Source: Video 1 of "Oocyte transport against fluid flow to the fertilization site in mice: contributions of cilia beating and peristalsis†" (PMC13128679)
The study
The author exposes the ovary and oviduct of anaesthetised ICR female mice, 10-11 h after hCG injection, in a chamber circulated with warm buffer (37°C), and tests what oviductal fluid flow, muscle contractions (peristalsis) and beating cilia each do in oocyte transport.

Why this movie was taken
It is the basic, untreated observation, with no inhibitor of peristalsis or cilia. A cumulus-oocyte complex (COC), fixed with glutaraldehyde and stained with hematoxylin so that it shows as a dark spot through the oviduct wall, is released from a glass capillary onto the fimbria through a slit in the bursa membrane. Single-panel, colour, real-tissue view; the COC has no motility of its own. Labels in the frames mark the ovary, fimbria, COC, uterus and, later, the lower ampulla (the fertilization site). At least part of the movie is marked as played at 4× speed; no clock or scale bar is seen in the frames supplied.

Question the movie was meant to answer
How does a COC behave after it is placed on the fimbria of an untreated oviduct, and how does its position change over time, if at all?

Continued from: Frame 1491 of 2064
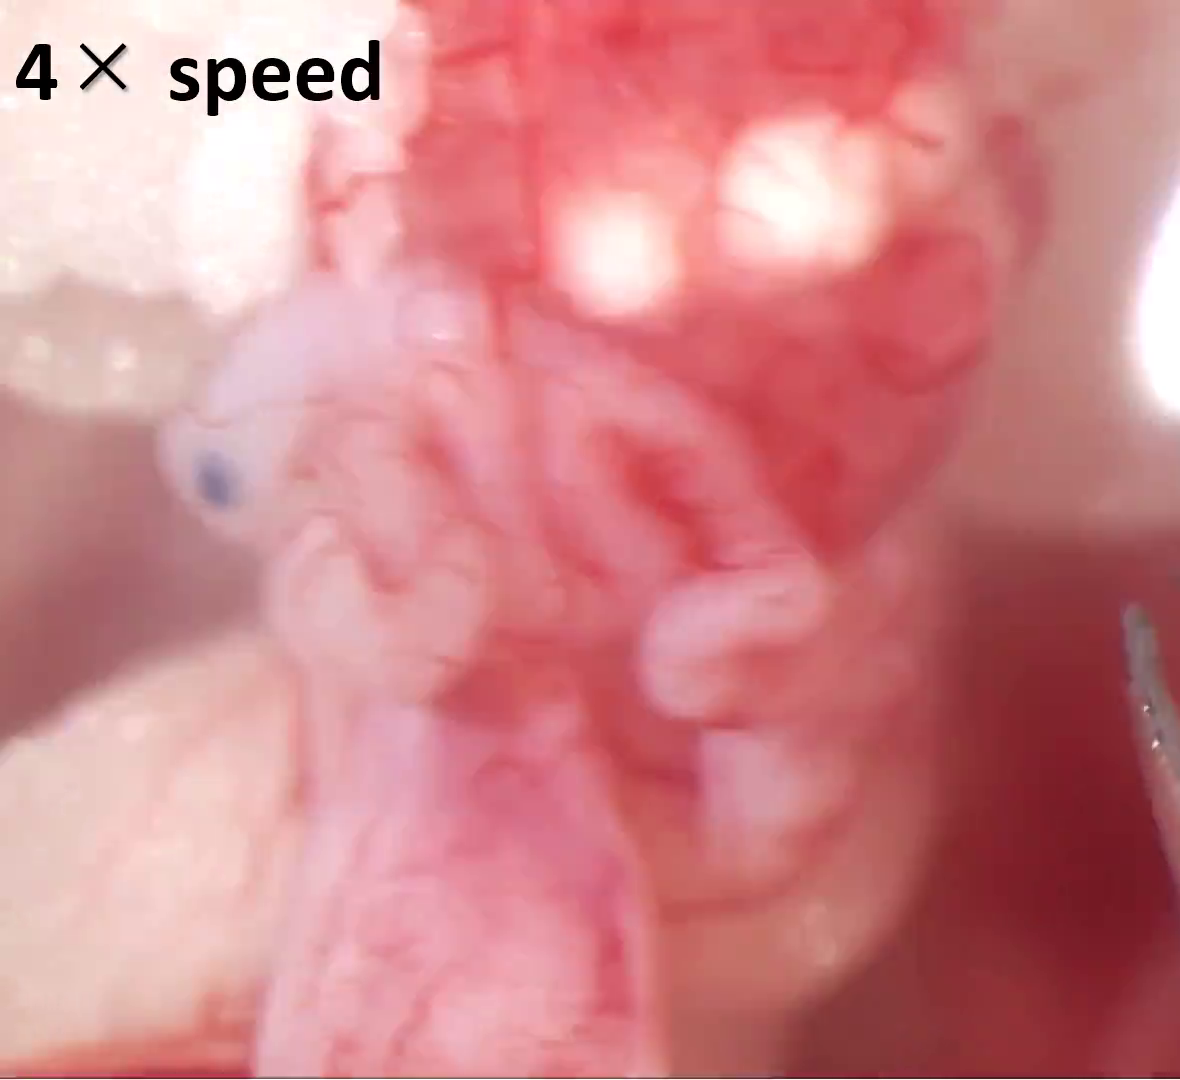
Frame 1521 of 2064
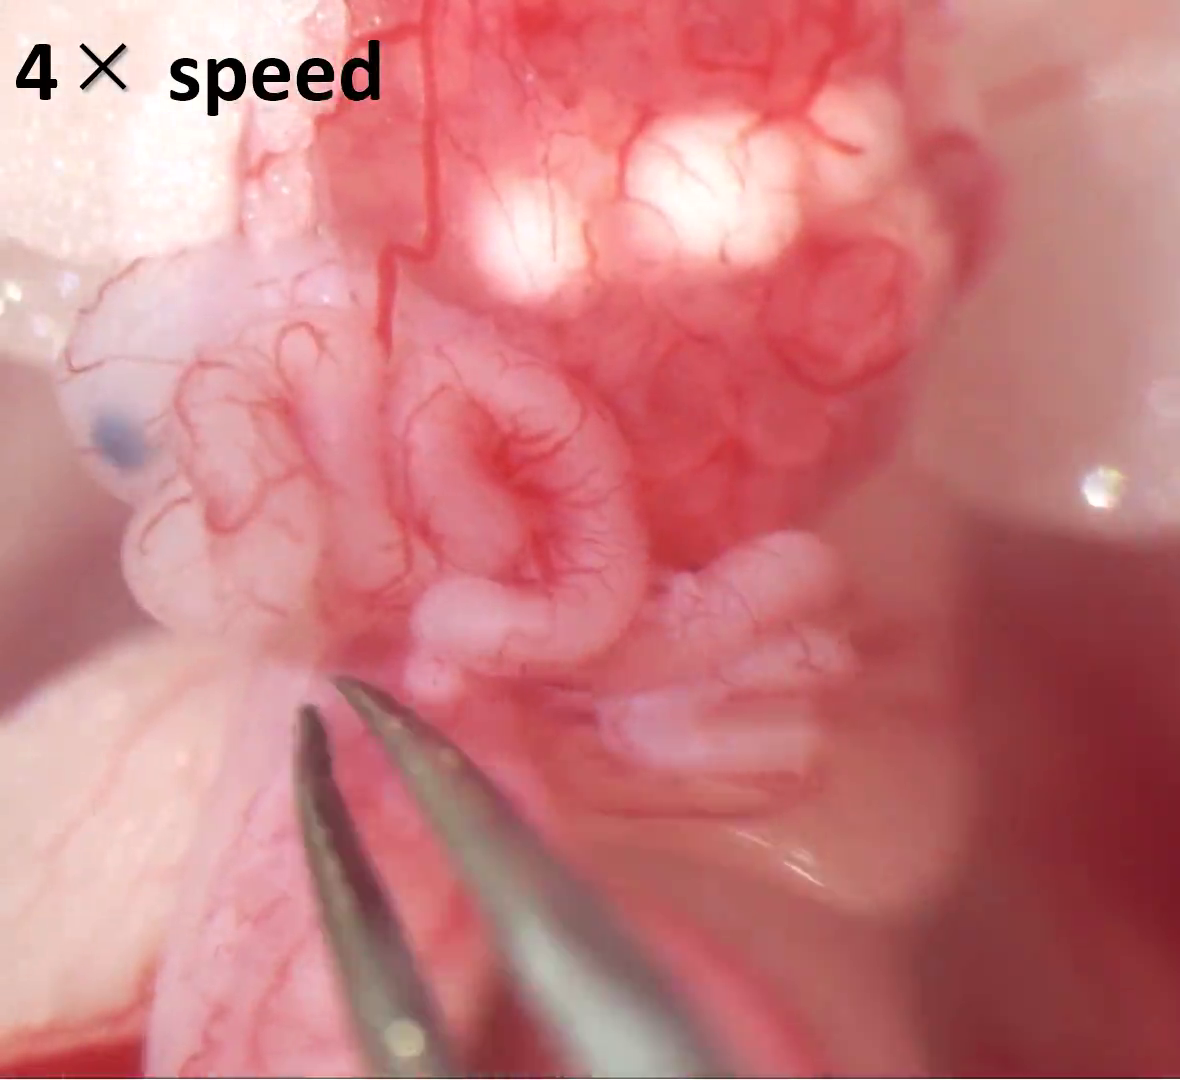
The oviduct holds the COC in the far bend of the pale outer loop, probably still ampulla, without clear further transport. The complex stays just past the fine wall vessel and at much the same distance from it while the whole tract shifts. The interval is short compared with the earlier advance, so a pause cannot be told from slow ciliary carriage.

The COC now looks softer and paler although the vessels on the wall above it are sharp. That fits a complex lying deeper, inside the lumen, and supports entry into the tube; a changed tilt of the bend could contribute.

The middle and lower coils change their arrangement early, as the tract resettles on its mesosalpinx, then keep their calibre with no travelling constriction. Forceps next reach over the uterine horn and open near its junction with the coils, displacing the horn and drawing the tissue under the lower coils taut. This is handling, not muscle contraction, and the COC does not jump with it.

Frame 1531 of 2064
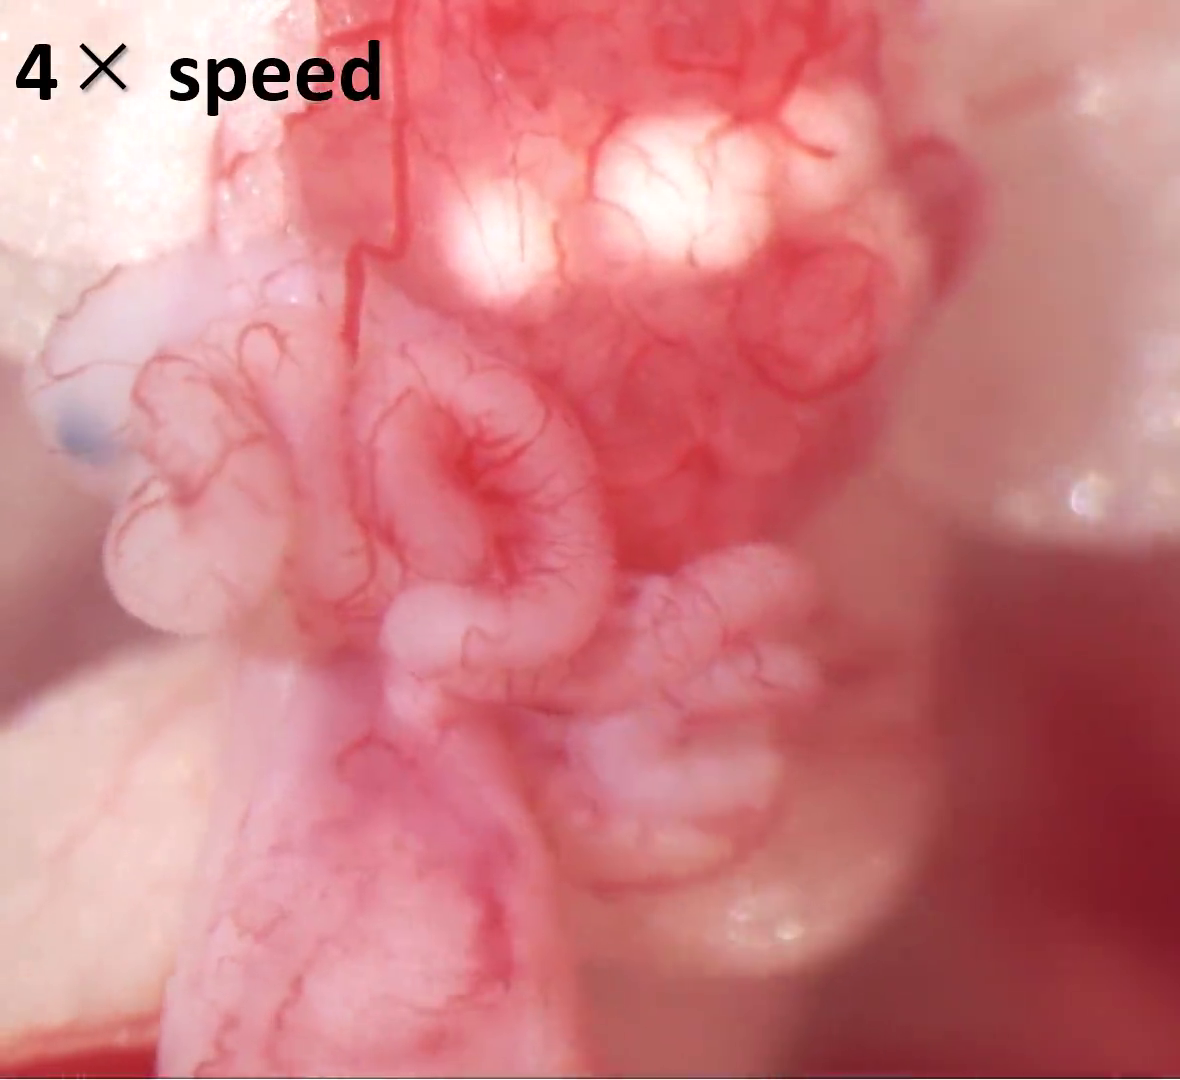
The oviduct makes no clear progress with the COC here; what moves is the tract recoiling from handling. As the forceps slide off the uterine horn and leave, the horn swings back beneath the coils. The lower coils, probably isthmus, had been drawn out flat and now spring back into a curved loop, as expected when tension on the elastic mesosalpinx is released. This recoil follows the release directly and affects neighbouring loops together, with no narrowing passing along the tube, so it is not peristalsis.

The COC shifts by about the same amount as the ovary and its surface vessel, and remains in the far bend of the pale outer loop, probably ampulla. It looks softer and smeared along the bend because that loop turns away and loses focus, while the neighbouring coil rolls across its edge. That the complex stays put through this jolt suggests it is seated within the lumen or its folds, though the interval is too short to show slow ciliary carriage.

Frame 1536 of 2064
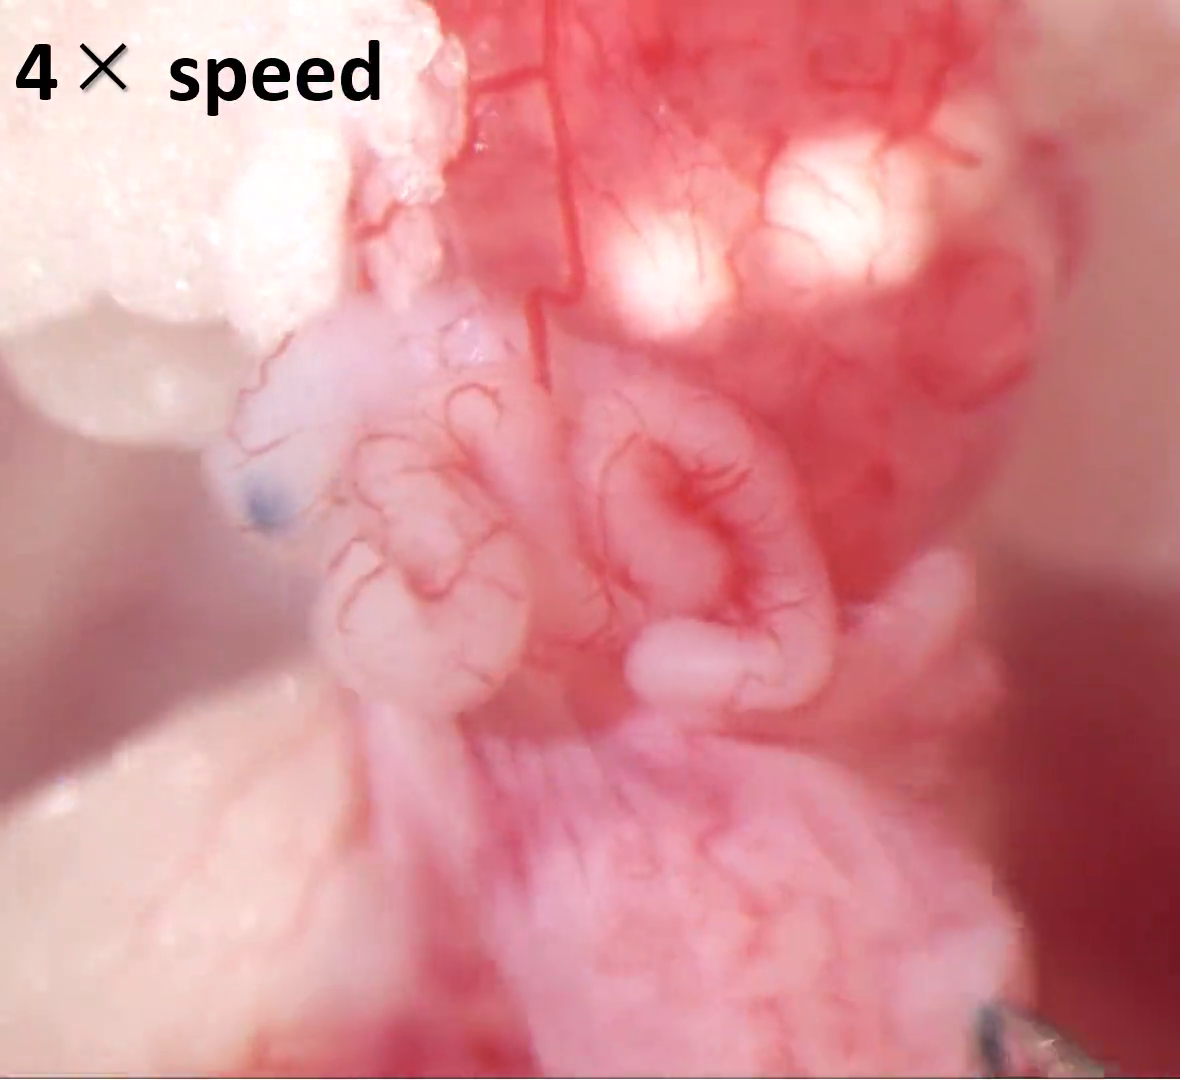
The oviduct keeps the COC seated in the far bend of the pale outer loop, probably ampulla, while the uterine horn is pulled across beneath the coils. The pull is mechanical: the horn and its connective tissue spread into a broad sheet with taut folds radiating from its attachment to the coils, and a forceps tip then appears at its edge. The middle coils near the horn are dragged further than the ovary and outer loop, as expected for tension passing along the elastic mesosalpinx. The lower coils, probably isthmus, become largely covered by the displaced horn rather than contracting.

The COC travels with its own bend and stays beside the same wall vessels, so this is not transport. It looks smaller and crisper as the neighbouring coil moves away and the bend tilts, not because it has lost cumulus. Its staying put through a second tug strengthens the idea that it is lodged in the lumen or folds; ciliary drive cannot be judged here.

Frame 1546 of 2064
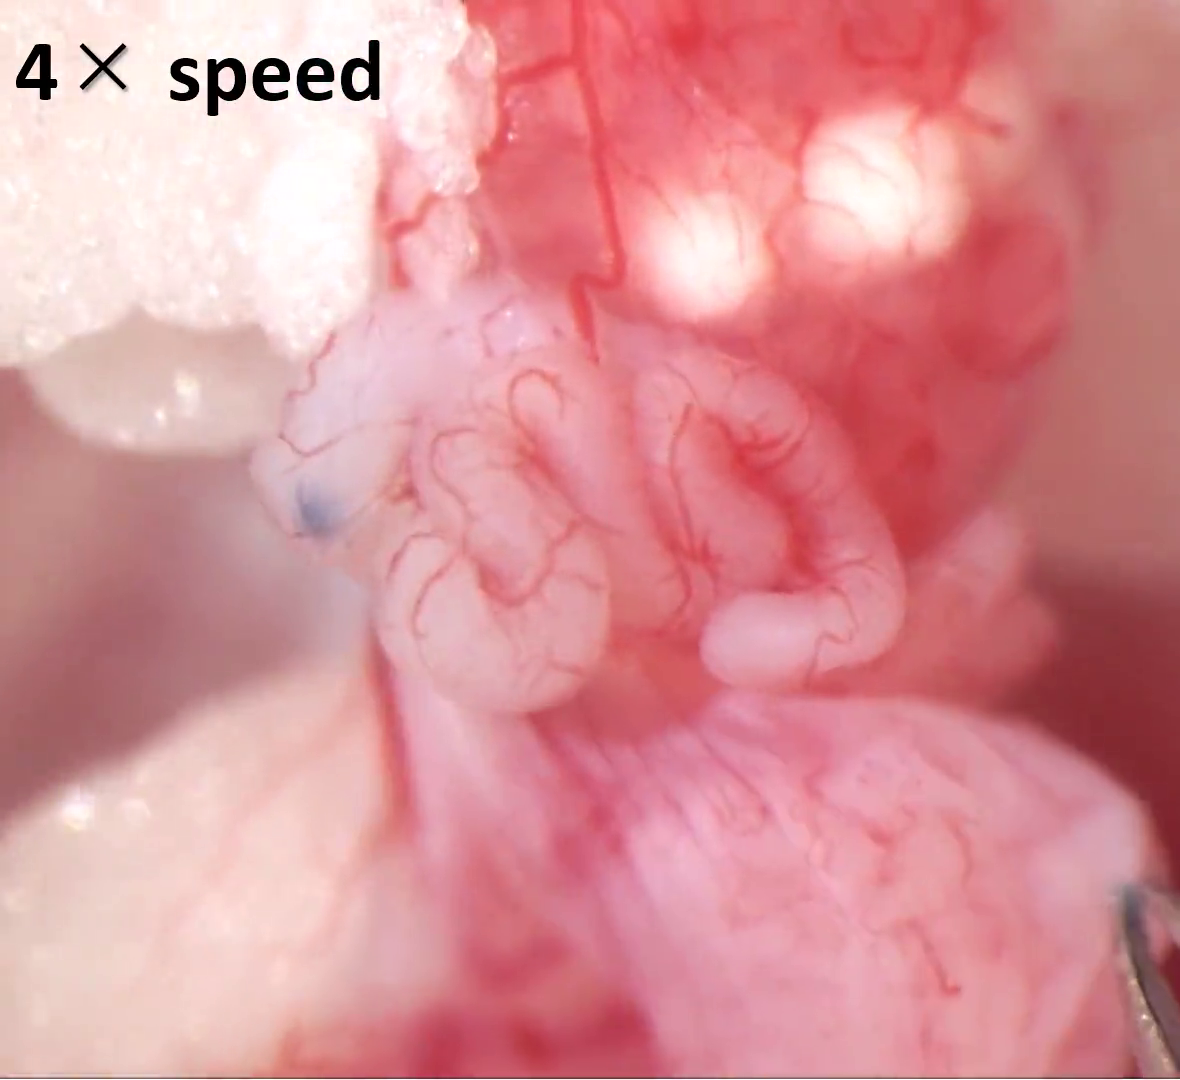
The oviduct keeps the COC in the far bend of the pale outer loop, probably ampulla, and shows no transport of its own while it is stretched from the uterine end. The forceps, still gripping the edge of the horn and its connective tissue, pull it outward and toward the ovary. Displacement falls off with distance from the grip: the horn's edge travels furthest, the middle and lower coils less, and the COC-bearing bend and ovary least. That gradient is what tension passing through the elastic mesosalpinx would give. The coils spread slightly from the outer bend but keep their calibre, with no travelling constriction.

The COC moves by about the same amount as its bend and the vessels on it, so it is carried with the wall. It looks fainter and a little more drawn out, probably because the bend has tilted. Its continued retention fits a complex seated among mucosal folds; whether cilia are pulling on it cannot be judged over so short an interval.

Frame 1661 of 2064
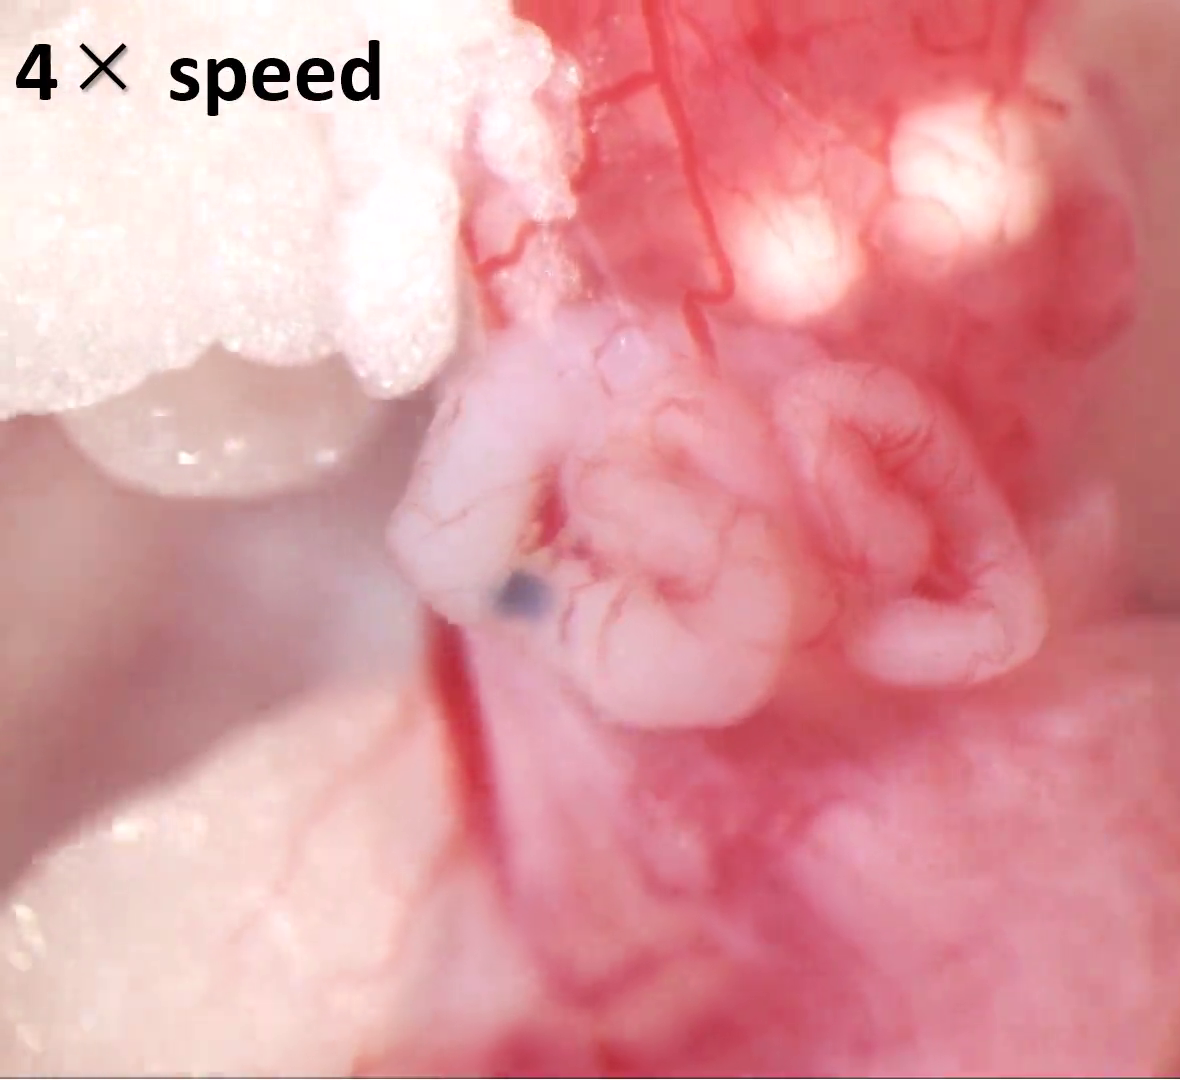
The oviduct resumes carrying the COC, moving it around the far bend of the pale outer loop, probably ampulla, to the side facing the rounded middle coil. The movement is uneven. For about the first half of the interval the COC stays close to the same V-shaped wall vessel with only slight progress, then it advances about one of its own lengths along the bend in a few tens of frames and settles at the inner side. The forceps-held horn still drags the whole tract, but this step is relative to the vessel and the middle coil, and no lasting backward step is clear.

The COC fades partway round, then reappears darker and more compact beside the middle coil. It probably passes deeper in the lumen, behind folds, and then comes back near the wall. It also darkens for a moment twice when the tract shifts, which fits changed tilt or focus rather than movement. Late on, the coils turn and a gap opens beside the loop, so tilt may exaggerate the last view, but the advance had begun before that.

My earlier idea that the COC was lodged now looks too strong; a long pause followed by release fits better. No constriction follows the complex and the loop keeps its calibre, so ciliary sweeping remains the likelier driver, though a brief weak contraction or inward fluid flow is not excluded.

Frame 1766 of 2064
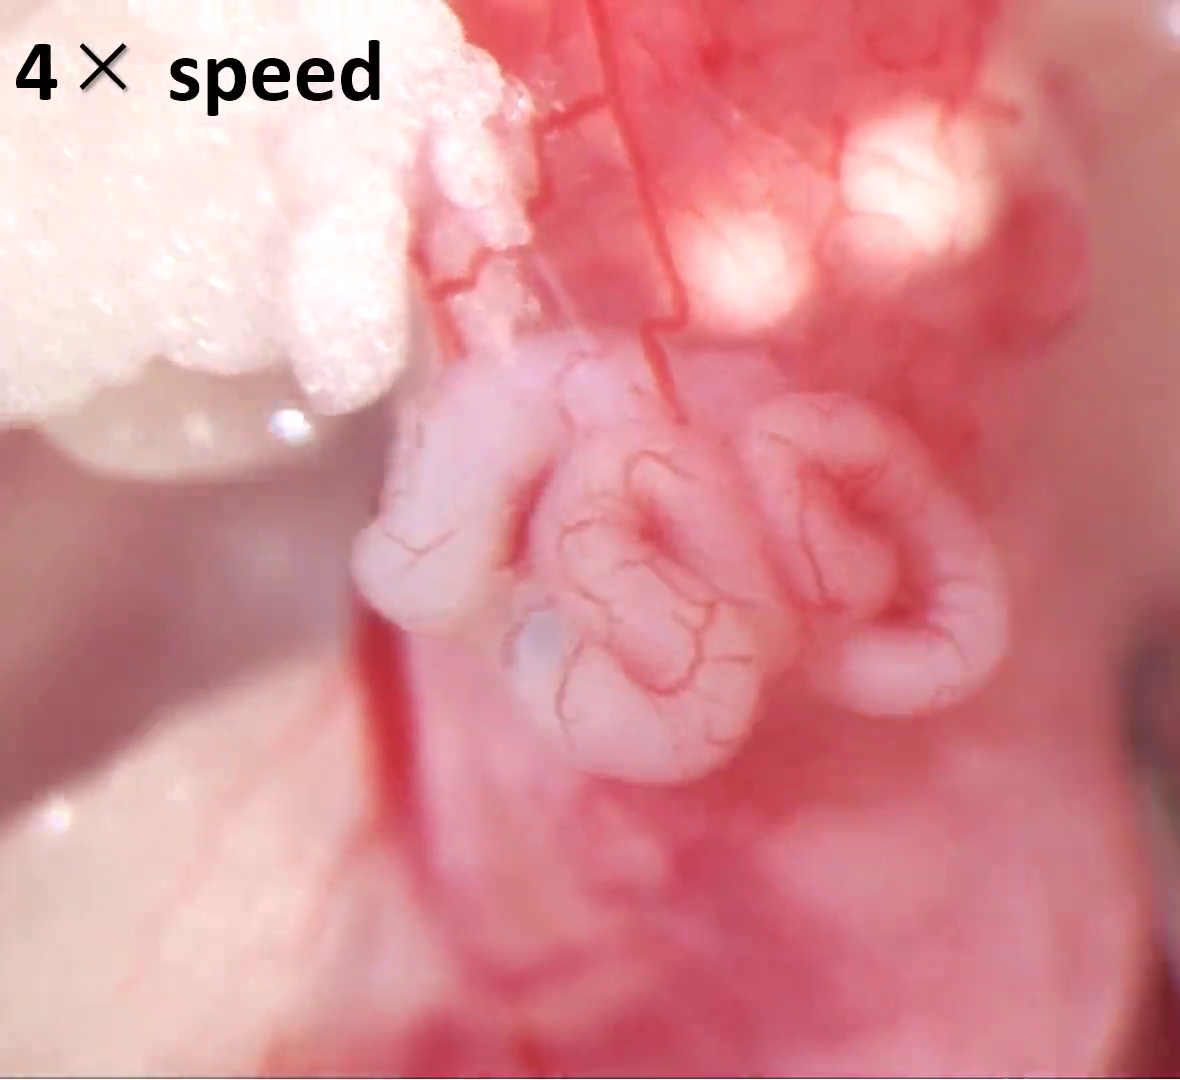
The oviduct carries the COC out of the pale outer loop and into the adjoining rounded middle coil, so these two coils are probably consecutive stretches of ampulla, the second nearer the fertilization site. At first the complex stays dark beside the gap between them. It then shrinks and fades almost to nothing while the coils barely move, and reappears as a broad, pale grey shadow in the near edge of the middle coil, beneath its wall vessels.

The fading fits a COC sinking deeper into the connecting bend, where more wall and mucosal folds scatter light, rather than losing cumulus. The whole tract shifts and blurs just as the shadow appears, so tilt may have helped expose it, but the COC ends farther from the outer loop's bend than before.

Neither loop narrows behind the complex, and no backward step is apparent. Sustained ciliary sweeping remains the likelier driver, though inward flow or weak contractions at the hidden bend cannot be excluded.

